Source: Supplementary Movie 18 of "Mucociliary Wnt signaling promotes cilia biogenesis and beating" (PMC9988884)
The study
The authors ask whether Wnt signalling plays any part in the formation and activity of motile cilia, using the ciliated skin of Xenopus tropicalis embryos and cultures of human airway cells.

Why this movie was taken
It is part of the human airway test. Primary respiratory epithelial cells from nasal brush biopsies of healthy donors were grown at an air-liquid interface, where they form an epithelium that includes multiciliated cells. This culture had recombinant WNT3A protein (1 µg/ml) on its apical side for 2 h; the label in the frame reads WNT3A. A separate movie shows a culture given control buffer. It is a single greyscale panel with no fluorescent marker described; the exact optics are not stated. The recording was made at 200 frames per second and 2.6 s are shown; the file has only about 77 frames, so recorded frames have probably been dropped. No scale bar or clock is visible, and the scale is not given.

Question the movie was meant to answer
How do the cilia of a human airway epithelium beat after 2 h with WNT3A, and does this differ from a culture given control buffer?

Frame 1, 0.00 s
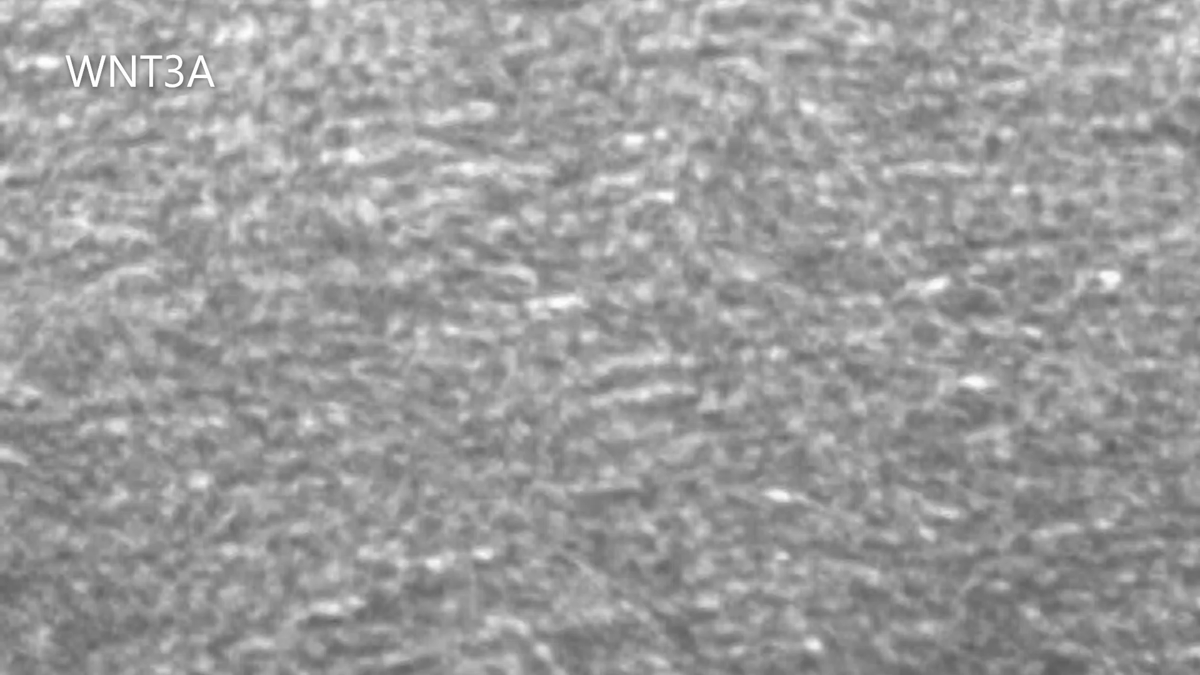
This is a human airway epithelium seen through its cilia, a sheet in which multiciliated cells sit among secretory and basal cells. Each mature multiciliated cell carries a couple of hundred motile cilia on its apical face. Inside each cilium, ATP-driven dynein arms slide the microtubule doublets of a 9+2 axoneme, bending it in a fast effective stroke and a slower recovery stroke. In healthy airway cells this repeats roughly ten times per second, and neighbouring cilia coordinate to propel mucus.

WNT3A, which binds Frizzled and LRP5/6 receptors, has been on the apical side for 2 h. That is probably too short to build many new multiciliated cells, so an effect on beating would more likely act on existing cilia, perhaps through kinases or phosphatases that regulate the axoneme, though some early transcription is possible.

The apical surface appears densely ciliated: short, fine streaks fill the field, many lying roughly parallel and some stacked in rows near the centre, as expected of cilia tips or shafts with a shared orientation. Individual cilia and cell borders are not resolved, so some texture could come from mucus or microvilli. One frame cannot show beating, and any WNT3A effect needs the control culture.

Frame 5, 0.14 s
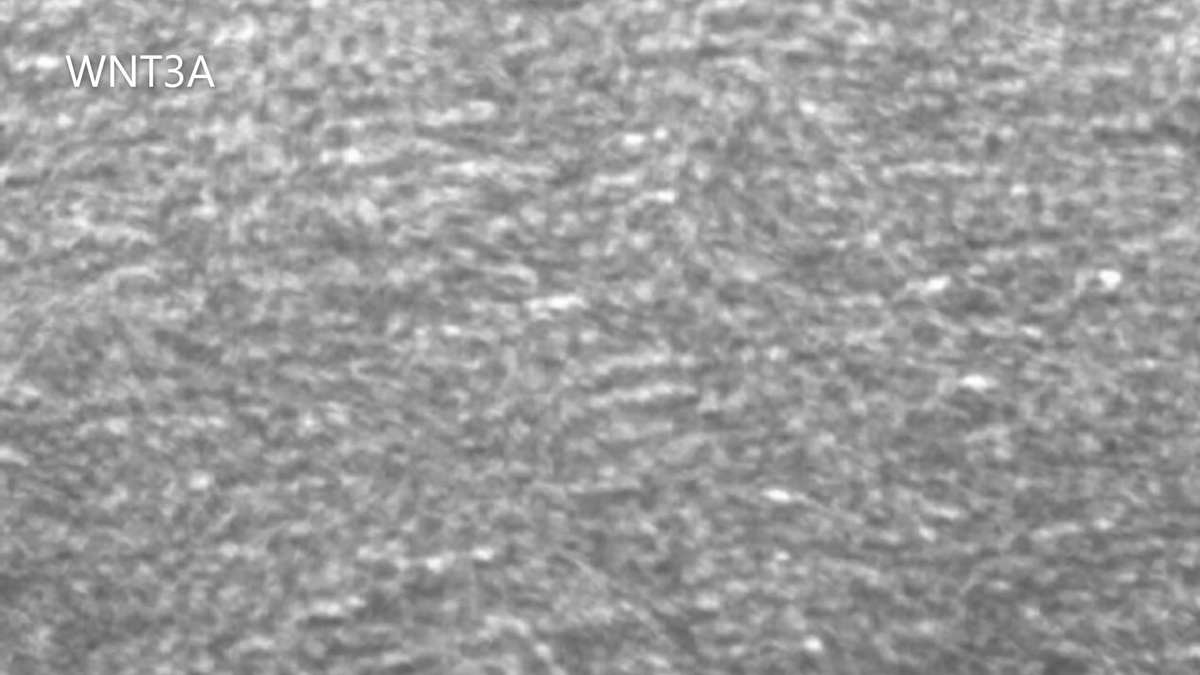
Cilia are probably already beating over this epithelium. Small patches of fine texture brighten and dim from one sample to the next, and one bright spot beside a small dark hollow dims twice in 0.14 s without moving. In other airway cultures filmed from above, ciliary beating is read from just such fluctuations in light, because the shafts change the light reaching the camera as they bend (PMC10394421).

The other bright spots and the stacked streaks near the centre stay in place. This weakens my earlier reading of the streaks as cilia: the fixed pattern is probably apical membrane, mucus or cell structure, with cilia too fine to resolve bending above it. One or two cycles are too few to give a rate, and compression could add some flicker, so nothing yet shows what WNT3A did.

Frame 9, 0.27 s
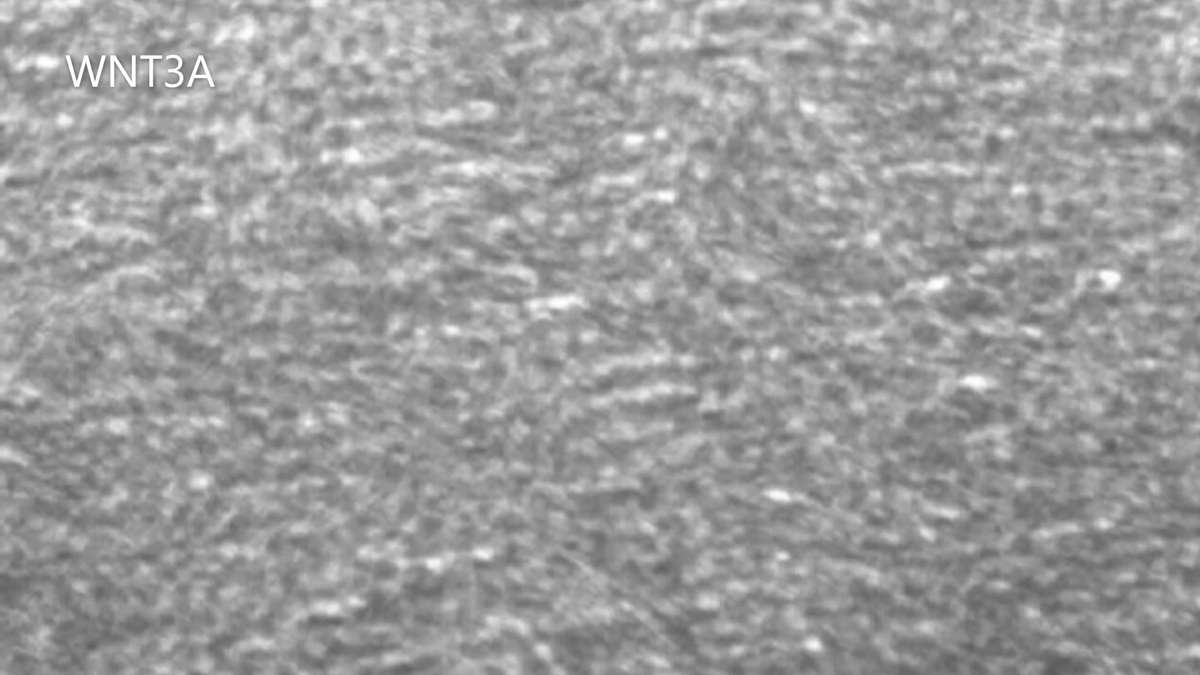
The epithelium carries on a rapid, local rhythm that is best explained by beating cilia. Patches that brighten in one sample tend to dim in the next and recover by the one after, and the spot beside the dark hollow has now dimmed three times in 0.27 s, close to the ten beats per second of healthy airway cells. The dynein-driven stroke is therefore seen as changing light, not as a shaft that can be followed.

The curved ridge, the stacked streaks and the other bright spots keep their shape and place. They are probably fixed to the cells or held in still mucus, so nothing visible is being carried over the surface. The rest of the epithelium flickers at differing moments, which argues against a shake of the whole culture or a flickering lamp. The effect of WNT3A cannot be judged without the control.

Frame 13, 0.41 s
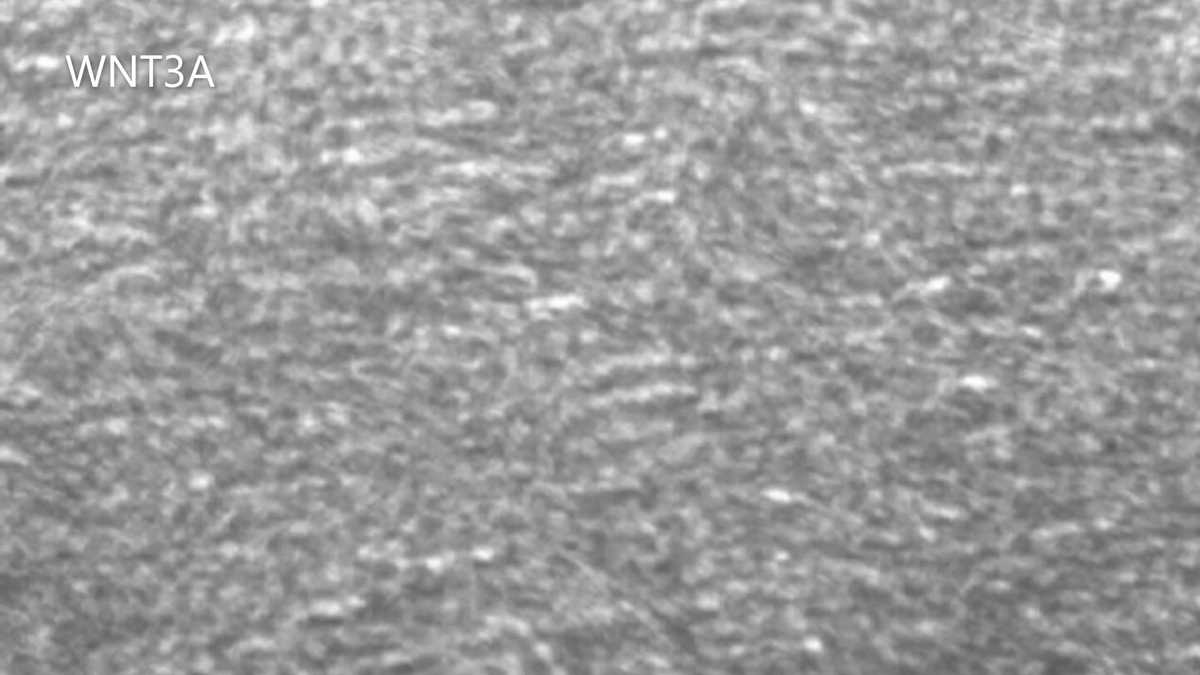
The cilia keep beating, and the rhythm is now long enough to weigh against slowed or arrested motility. Most patches reverse their brightness between samples about 0.03 s apart, much faster than the 2-3 beats per second of a cold or failing airway culture. The curved ridge, the stacked streaks and the bright spots hold their positions beneath this flicker, so the still features say little about the axonemes.

The rhythm also bears on the clock. If these were consecutive frames taken 200 times per second, the same alternation would mean about 80 beats per second, far beyond any airway cilium. Frames have therefore been dropped, and about 0.41 s has really passed. Single shafts are unresolved, so the shape of the stroke is unknown, and a WNT3A effect remains untested.

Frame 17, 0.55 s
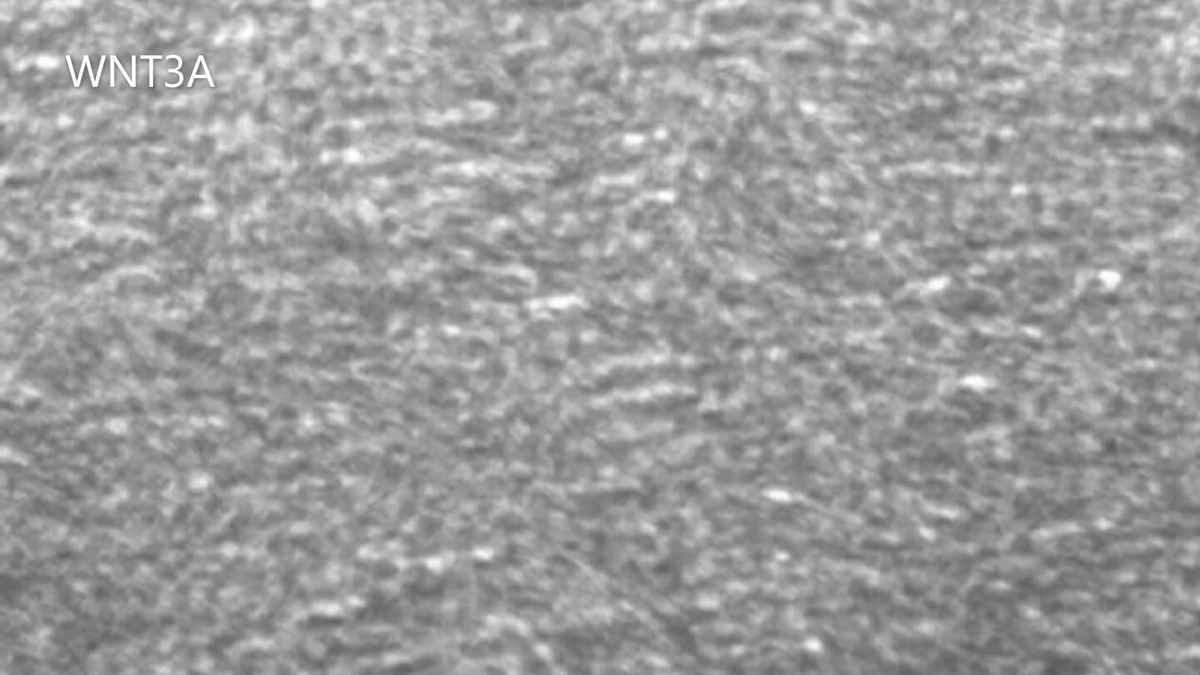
The cilia beat at a rate that can now be estimated: most patches cycle about 12 to 13 times per second, slightly above the ten I gave as typical. This means dynein arms are using ATP and bending axonemes across much of the sheet after 2 h with WNT3A. The curved ridge, stacked streaks and bright spots keep their place, as an apical surface would beneath moving cilia.

One limit belongs with this number. Samples come about 29 times per second, so a patch beating about 17 times per second would look the same as one beating 12. Published cultures of human nasal cells at 37 °C range from 5 to 17 beats per second (PMC12193728), so the lower value is the safer reading but the higher is not excluded. Neither says whether WNT3A changed the rate.

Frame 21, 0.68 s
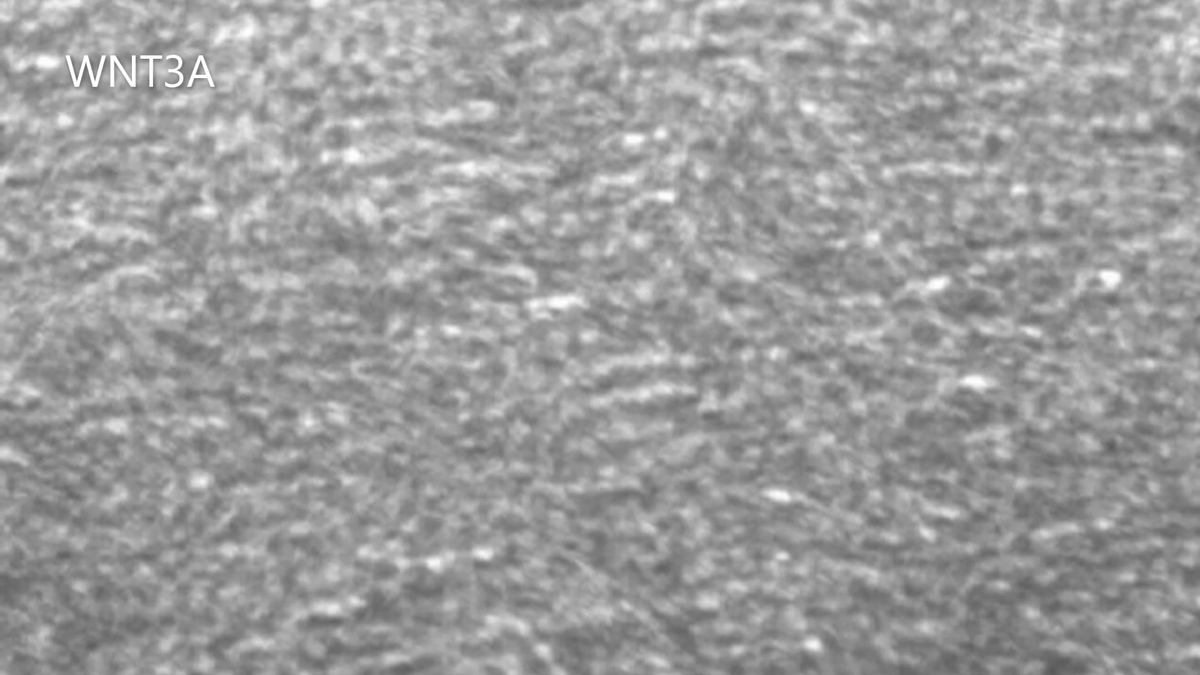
The epithelium beats as a mosaic. The flicker is stronger around the curved ridge than around the stacked streaks near the centre, as expected where multiciliated cells lie among cells with few or no cilia, although focus and light could also make some areas look quieter. In both places the ridge, spots and streaks themselves stay put.

The fixed structures are not rocked by their neighbours. They are therefore probably stiff, attached to the cell surface or held in a firm mucus gel; their stillness does not mean that little beating goes on nearby, because the flicker around them shows otherwise. The typical rate remains 12 to 13 beats per second. WNT3A cannot be credited with it without the control.

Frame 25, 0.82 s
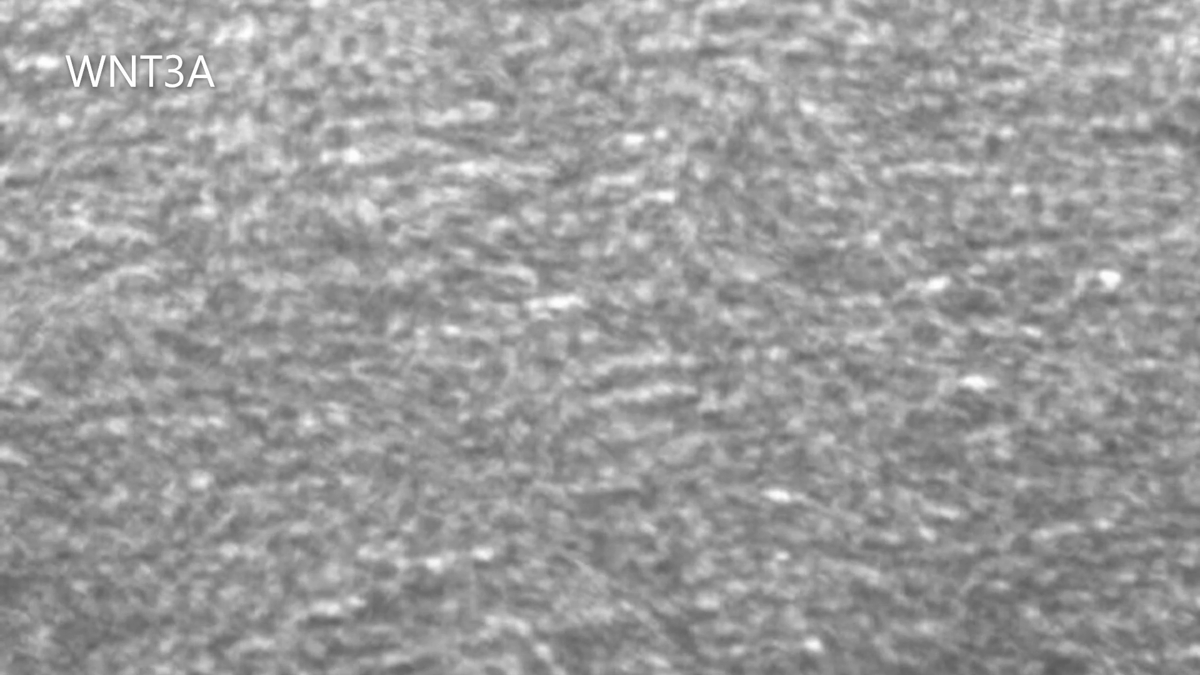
The cilia go on beating at about 12 times per second without a visible change in strength. The fine texture between the curved ridge, bright spots and stacked streaks brightens and dims rhythmically while those features stay fixed. No large region pauses or restarts within the time seen so far.

Viewed from above, beating cilia appear as brightness flicker over a stationary surface, as shafts cross the light path, and that is what this epithelium shows. Compression alone is a poor explanation: it would not be expected to give different cells their own timing. Brightness does not measure how far a shaft swings, however, so the amplitude of the stroke and its force on mucus remain unknown. Whether WNT3A altered the rate still depends on the control.

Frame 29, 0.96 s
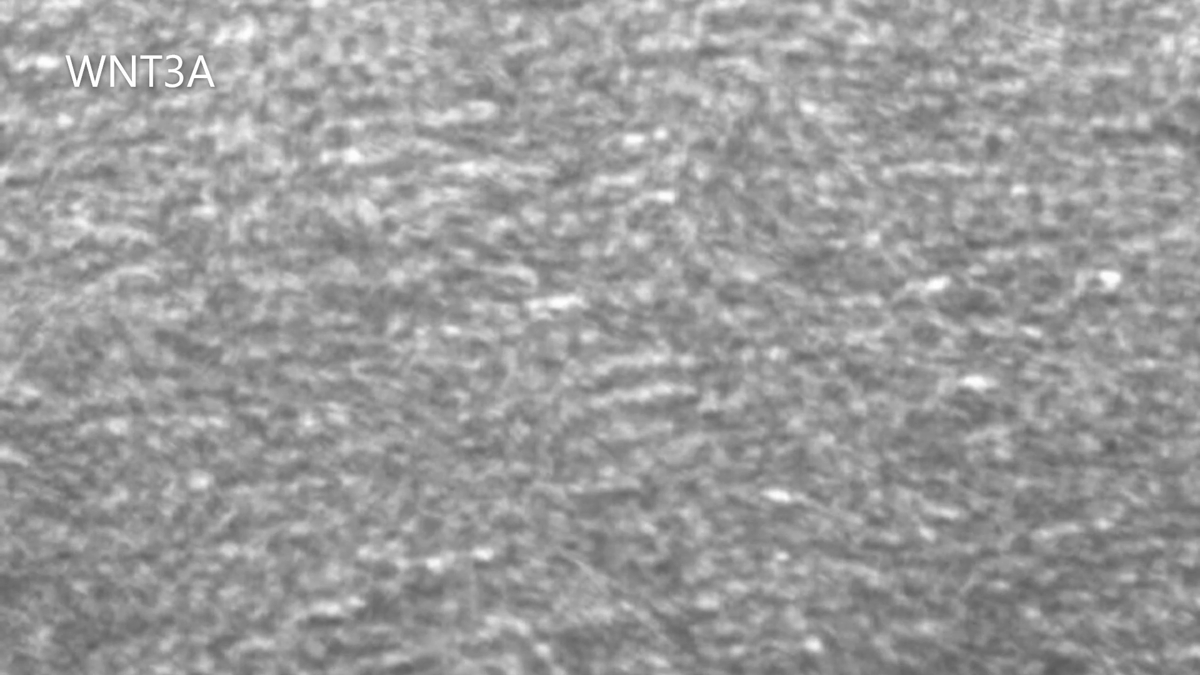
Beating is coordinated only over short distances. Points within one small patch brighten together, but the phase relation fades over a distance no greater than the short streaks of the texture, and more distant patches show no fixed phase. Neighbouring groups of cilia therefore beat largely independently, and no long wave is seen crossing the sheet. In intact airways, cilia on adjacent cells beat slightly out of phase and form metachronal waves (PMC11444503); cultured cells, without the tissue's long-range cues, probably align less well.

Nearly a second has passed, about twelve beats in a typical patch. The curved ridge, bright spots and stacked streaks have not moved. A wave too fine for this view could be missed, and the movie does not show whether WNT3A affects coordination.

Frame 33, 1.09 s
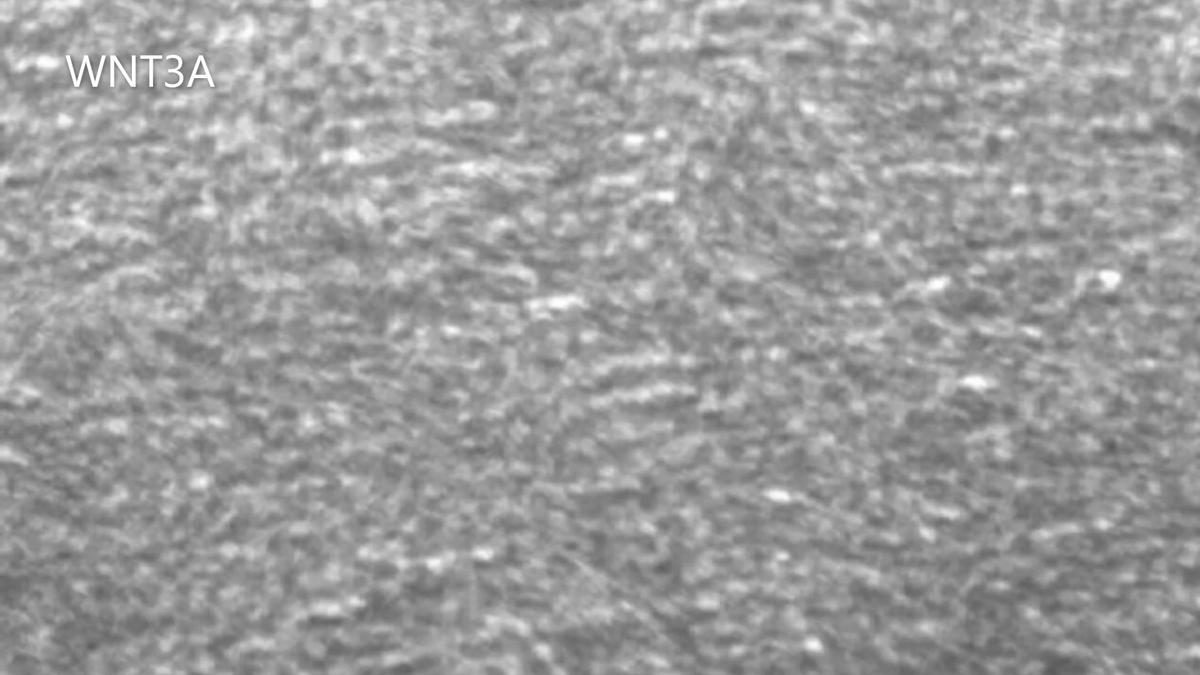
The cilia continue to beat, and the texture just below the curved ridge is one of the places where this shows well: it brightens and dims about 13 times per second and does not settle into a darker state. The ridge, bright spots and stacked streaks keep their places. A slight jump in texture over the whole field near 1.03 s comes from compression and has no biological meaning.

A WNT3A signal could raise or lower beat frequency, for example by shifting the balance of kinase and phosphatase activity on axonemal proteins. The rate itself can be read from the periodic changes in brightness, so the test is now clear: the same reading in the control culture would show whether the two differ.

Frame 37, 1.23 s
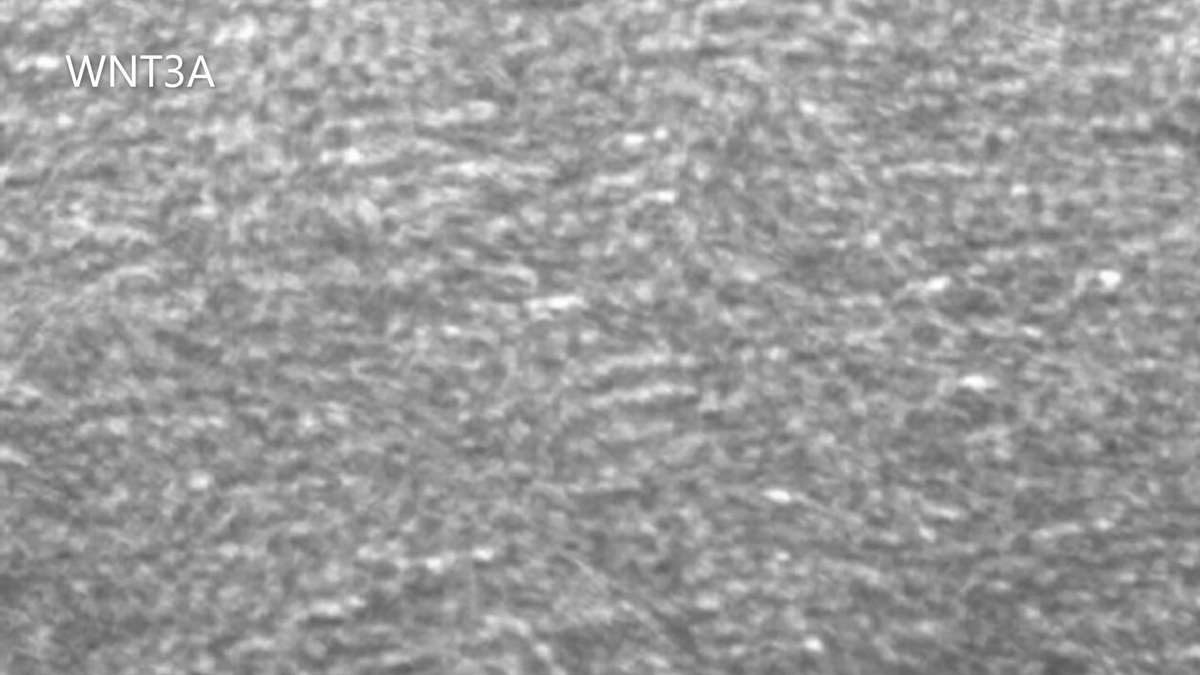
Beating continues at an unchanged pace over an apical surface that does not move. The bright spot beside the dark hollow pulses about 10 to 11 times per second, a little slower than the typical patch, while its position stays fixed to well within its own width. Such a spot is probably a feature at or beneath the cilia whose light is changed at each stroke, or a tuft seen end-on; it is not a loose particle swept along.

Airway cilia are about 6-7 µm long and their tips usually sweep several micrometres, so the ridge and stacked streaks would move visibly if they were single beating shafts at high magnification. They are more probably fixed apical structures. Stroke length cannot be measured without a scale, and a WNT3A effect is still unproven.

